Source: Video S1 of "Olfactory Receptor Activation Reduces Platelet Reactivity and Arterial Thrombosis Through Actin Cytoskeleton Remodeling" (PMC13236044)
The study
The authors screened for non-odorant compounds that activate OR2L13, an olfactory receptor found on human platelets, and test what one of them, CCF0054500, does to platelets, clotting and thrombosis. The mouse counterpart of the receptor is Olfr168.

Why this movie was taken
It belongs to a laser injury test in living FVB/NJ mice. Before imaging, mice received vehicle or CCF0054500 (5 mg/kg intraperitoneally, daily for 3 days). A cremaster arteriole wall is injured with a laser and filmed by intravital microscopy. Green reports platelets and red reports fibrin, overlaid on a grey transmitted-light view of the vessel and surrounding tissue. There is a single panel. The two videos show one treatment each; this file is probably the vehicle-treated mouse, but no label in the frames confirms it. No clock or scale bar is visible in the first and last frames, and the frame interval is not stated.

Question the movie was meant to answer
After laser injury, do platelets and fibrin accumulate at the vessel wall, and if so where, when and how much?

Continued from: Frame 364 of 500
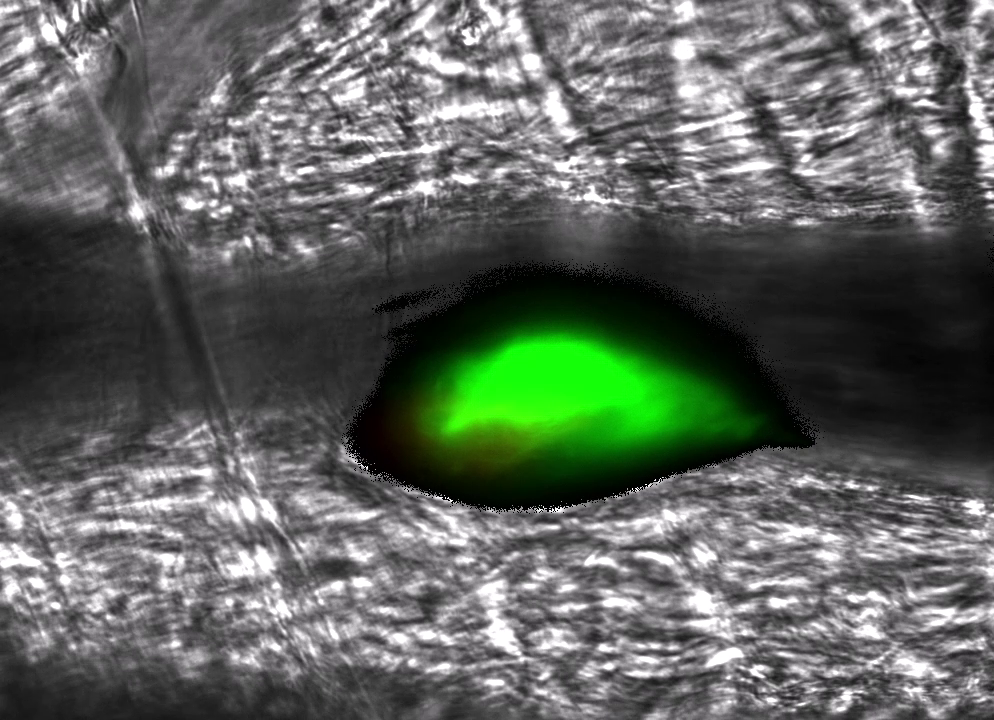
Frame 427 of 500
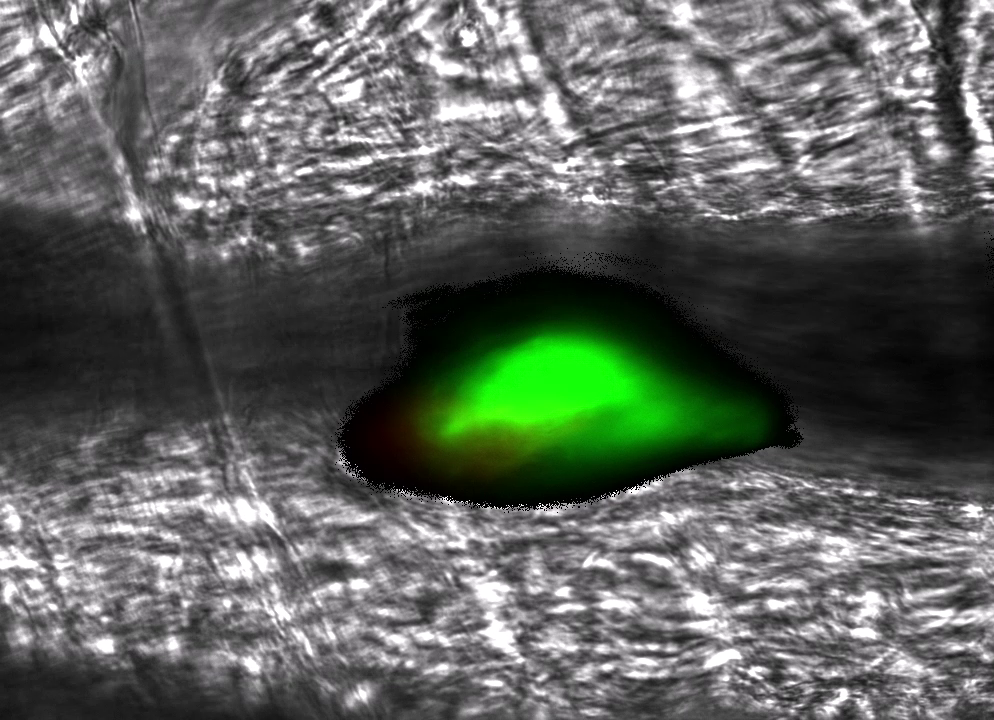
Platelets and fibrin are now moving in opposite directions: the platelet mass shrinks slowly while fibrin extends. Total platelet signal falls by a little over a tenth, the saturated core loses about a quarter of its area and sinks slightly, and its crest sits a little farther downstream even allowing for tissue drift. The weak platelet signal over the upstream face also recedes, so the erosion inferred earlier probably continues, only more slowly. Core platelets are probably held by αIIbβ3 links and contraction, although bleaching could add to the loss.

Downstream, the pointed tail becomes a shorter, blunter fringe with a brighter end by frame 427, suggesting that loosely bound platelets are still rearranging there rather than building a larger mass. No further fragment is seen creeping along the wall beyond it.

A weak, elongated patch in the open channel at frame 395 is gone in the next frame, which fits platelets or a small aggregate passing; its source cannot be seen.

Fibrin brightens at the upstream wound edge, and that edge advances several times farther than the surrounding tissue drifts. Thrombin is therefore probably still being made at the upstream wall, with no sign of lysis.

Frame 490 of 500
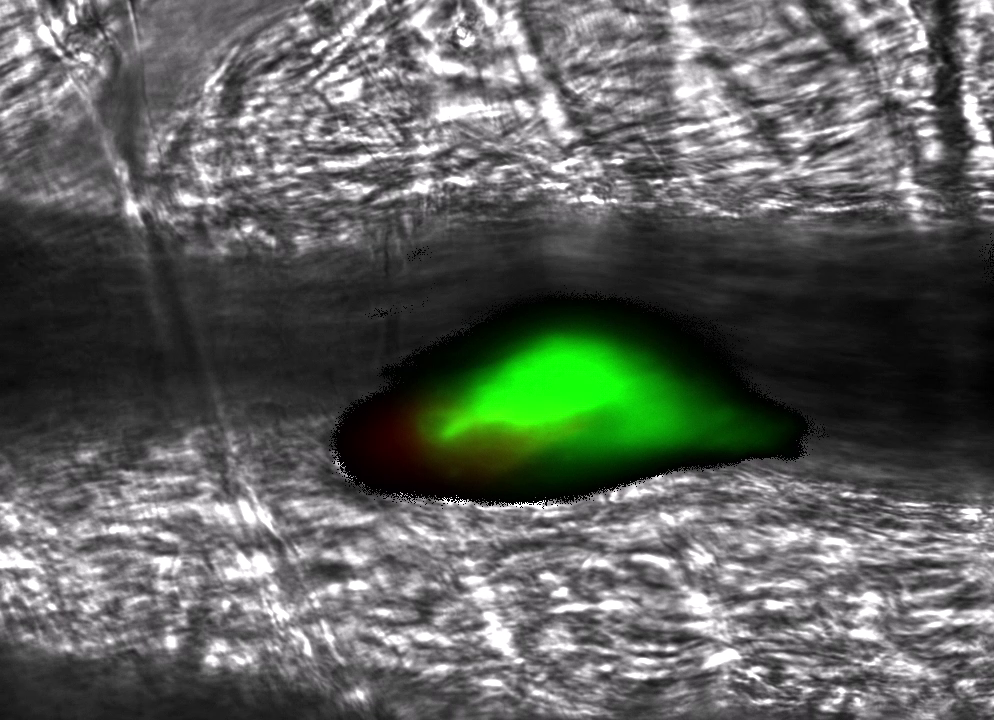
The thrombus is still in its slow decline, losing platelet signal at its margins while its core stays anchored to the wound and fibrin continues to gain. The core sinks slightly and narrows from a rounded dome to a blunt peak as the upstream face recedes further into an even slope. Total platelet signal drops by a little under a tenth, a gradual change that fits slow erosion by flow or compaction through αIIbβ3, with bleaching possibly adding to it.

Downstream, the bright blunt end seen at frame 427 fades by about frame 459 and the fringe tapers again, its tip lengthening to frame 479 and then shortening. That blunt end was therefore a passing state, probably loosely bound platelets that rearranged or left, though no departure is seen.

The thin platelet strand over the fibrin persists, and fibrin brightens and edges farther upstream along the wall, so slow deposition probably continues without visible lysis. The constricted vessel close to the wound on the upstream side is reopening too, while farther away the flanks are almost back to their resting width. Streaks in the open channel suggest continuing flow, so the injury has produced a platelet-rich, non-occlusive thrombus.

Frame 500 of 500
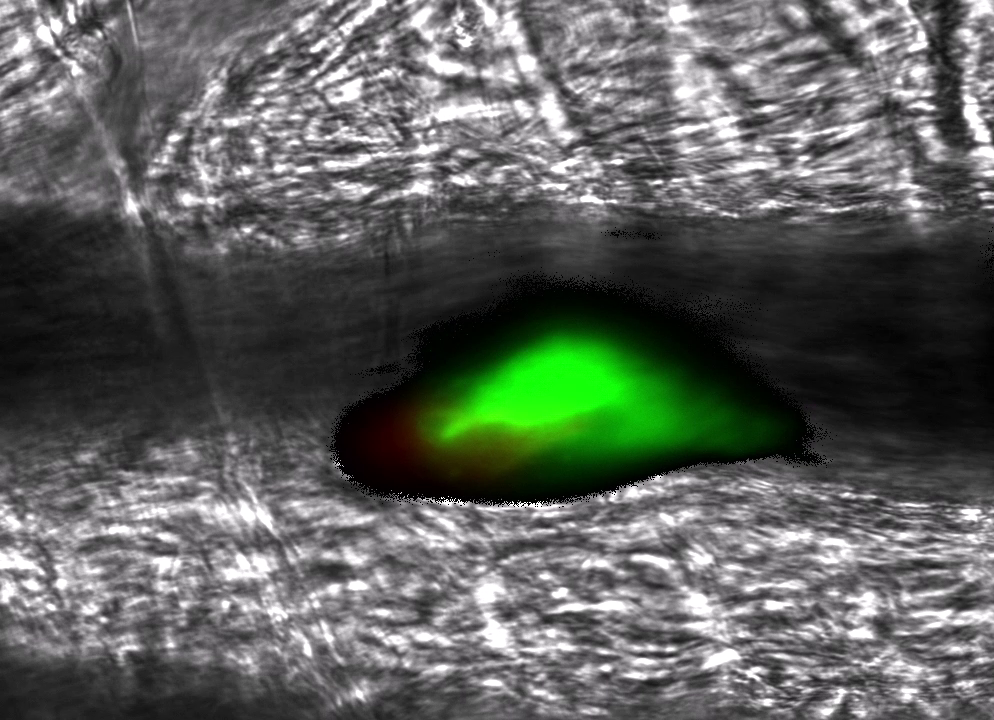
The thrombus is essentially at steady state as the movie ends. Its platelet core keeps its shape and its hold on the wound, the fibrin changes too little to separate from noise, and the downstream tip only lengthens and shortens from moment to moment. Weak platelet signal around the dome and in the open channel also comes and goes, which fits platelets passing or binding briefly, although signal this close to background could flicker through the overlay alone. The slow trends inferred earlier are too slight to detect over so few frames.

Across the movie, faint platelet adhesion came before detectable fibrin. Platelets then surged, peaked near frames 273-282 and fell to about 60% of that peak by erosion, shedding and probable compaction, whereas fibrin rose throughout and spread upstream along the injured wall. The platelet-rich mass never visibly closed the vessel. The injured wall therefore probably supported a strong but passing platelet response and a slower, persistent coagulation response. One unlabelled animal cannot show whether Olfr168 activation changes either; that needs the other treatment and replicate injuries.

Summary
Healthy endothelium keeps platelets and coagulation quiet. Laser injury breaks that restraint, and exposed tissue factor, thrombin, ADP and thromboxane probably drive the response. The arteriole begins at rest (frame 1). Its wall is disrupted at frame 11, and the flanking segments constrict at once, almost fully by frames 31-37. A faint platelet patch appears on the lesion by frame 38 and fluctuates. Fibrin signal emerges at the wound base by about frame 85 and keeps increasing to the end.

A second platelet cluster persists from about frame 115 and enlarges sharply from frame 127. The clusters' margins meet at frames 152-159 and consolidate by frame 208. Capture upstream and shedding downstream then shape the mass. Platelet signal peaks near frames 273-282 and falls to about 60% of that by frame 500, through erosion, visible loss of small aggregates and probable compaction. Meanwhile fibrin spreads upstream along the wall and the constricted flanks widen again. A platelet core remains anchored and an open channel persists. Frame interval is unknown, so real rates cannot be given.

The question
Yes: platelets and fibrin both accumulate at the injured wall. Fibrin sits at the wound base (detectable from about frame 85; clear by frame 137) and extends upstream throughout. Platelets form a much larger mass projecting into the lumen and downstream, growing mainly over frames 127-252, peaking near frame 280 and declining afterwards. Frames 137, 229, 276, 364 and 500 show the sequence.

The movie answers where and in what order clearly, but how much only partly: platelet signal saturates and cannot be compared directly with fibrin brightness. It does not by itself test CCF0054500. The paper's other recording, probably the treated mouse, shows a much smaller platelet mass and late, strong fibrin, which fits this being the vehicle animal; but treatment is unlabelled, display scaling may differ, and there is one injury each.

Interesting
1. Constriction reverses. The flanks lose roughly a quarter to 40% of their width within about 25 frames of injury, before any platelet mass, then return to over 90% of rest by frame 500; the upstream segment nearest the wound reopens last and only partly. Smooth muscle may relax as endothelial nitric oxide signalling recovers or a local constrictor fades. Widening is fairly certain, its cause is not. Test: measure diameter and flow with nitric oxide synthase or thromboxane-receptor blockade.

2. Platelets and fibrin uncouple. Fibrin keeps rising while platelets decline, and from frame 229 to 500 its upstream edge advances about a quarter of the resting vessel width beyond tissue drift, into places with little platelet signal. Continued thrombin production at the upstream wall, with platelet ADP stores exhausted, could explain both; modelling of laser injury places thrombin generation upstream and links shrinkage to ADP depletion [PMC13004377]. The pattern is clear, the cause uncertain. Test: unsaturated three-dimensional imaging, with late thrombin inhibition.

3. The downstream tail sheds. A fragment lies apart from the mass at frame 242, and two small aggregates creep away along the wall (frames 305-344 and 343-355), far slower than free blood would carry them. They are probably rolling or loosely tethered. Shedding is clear; the bonds involved are not. Test: P2Y12 blockade, P-selectin or von Willebrand factor imaging and faster filming downstream.

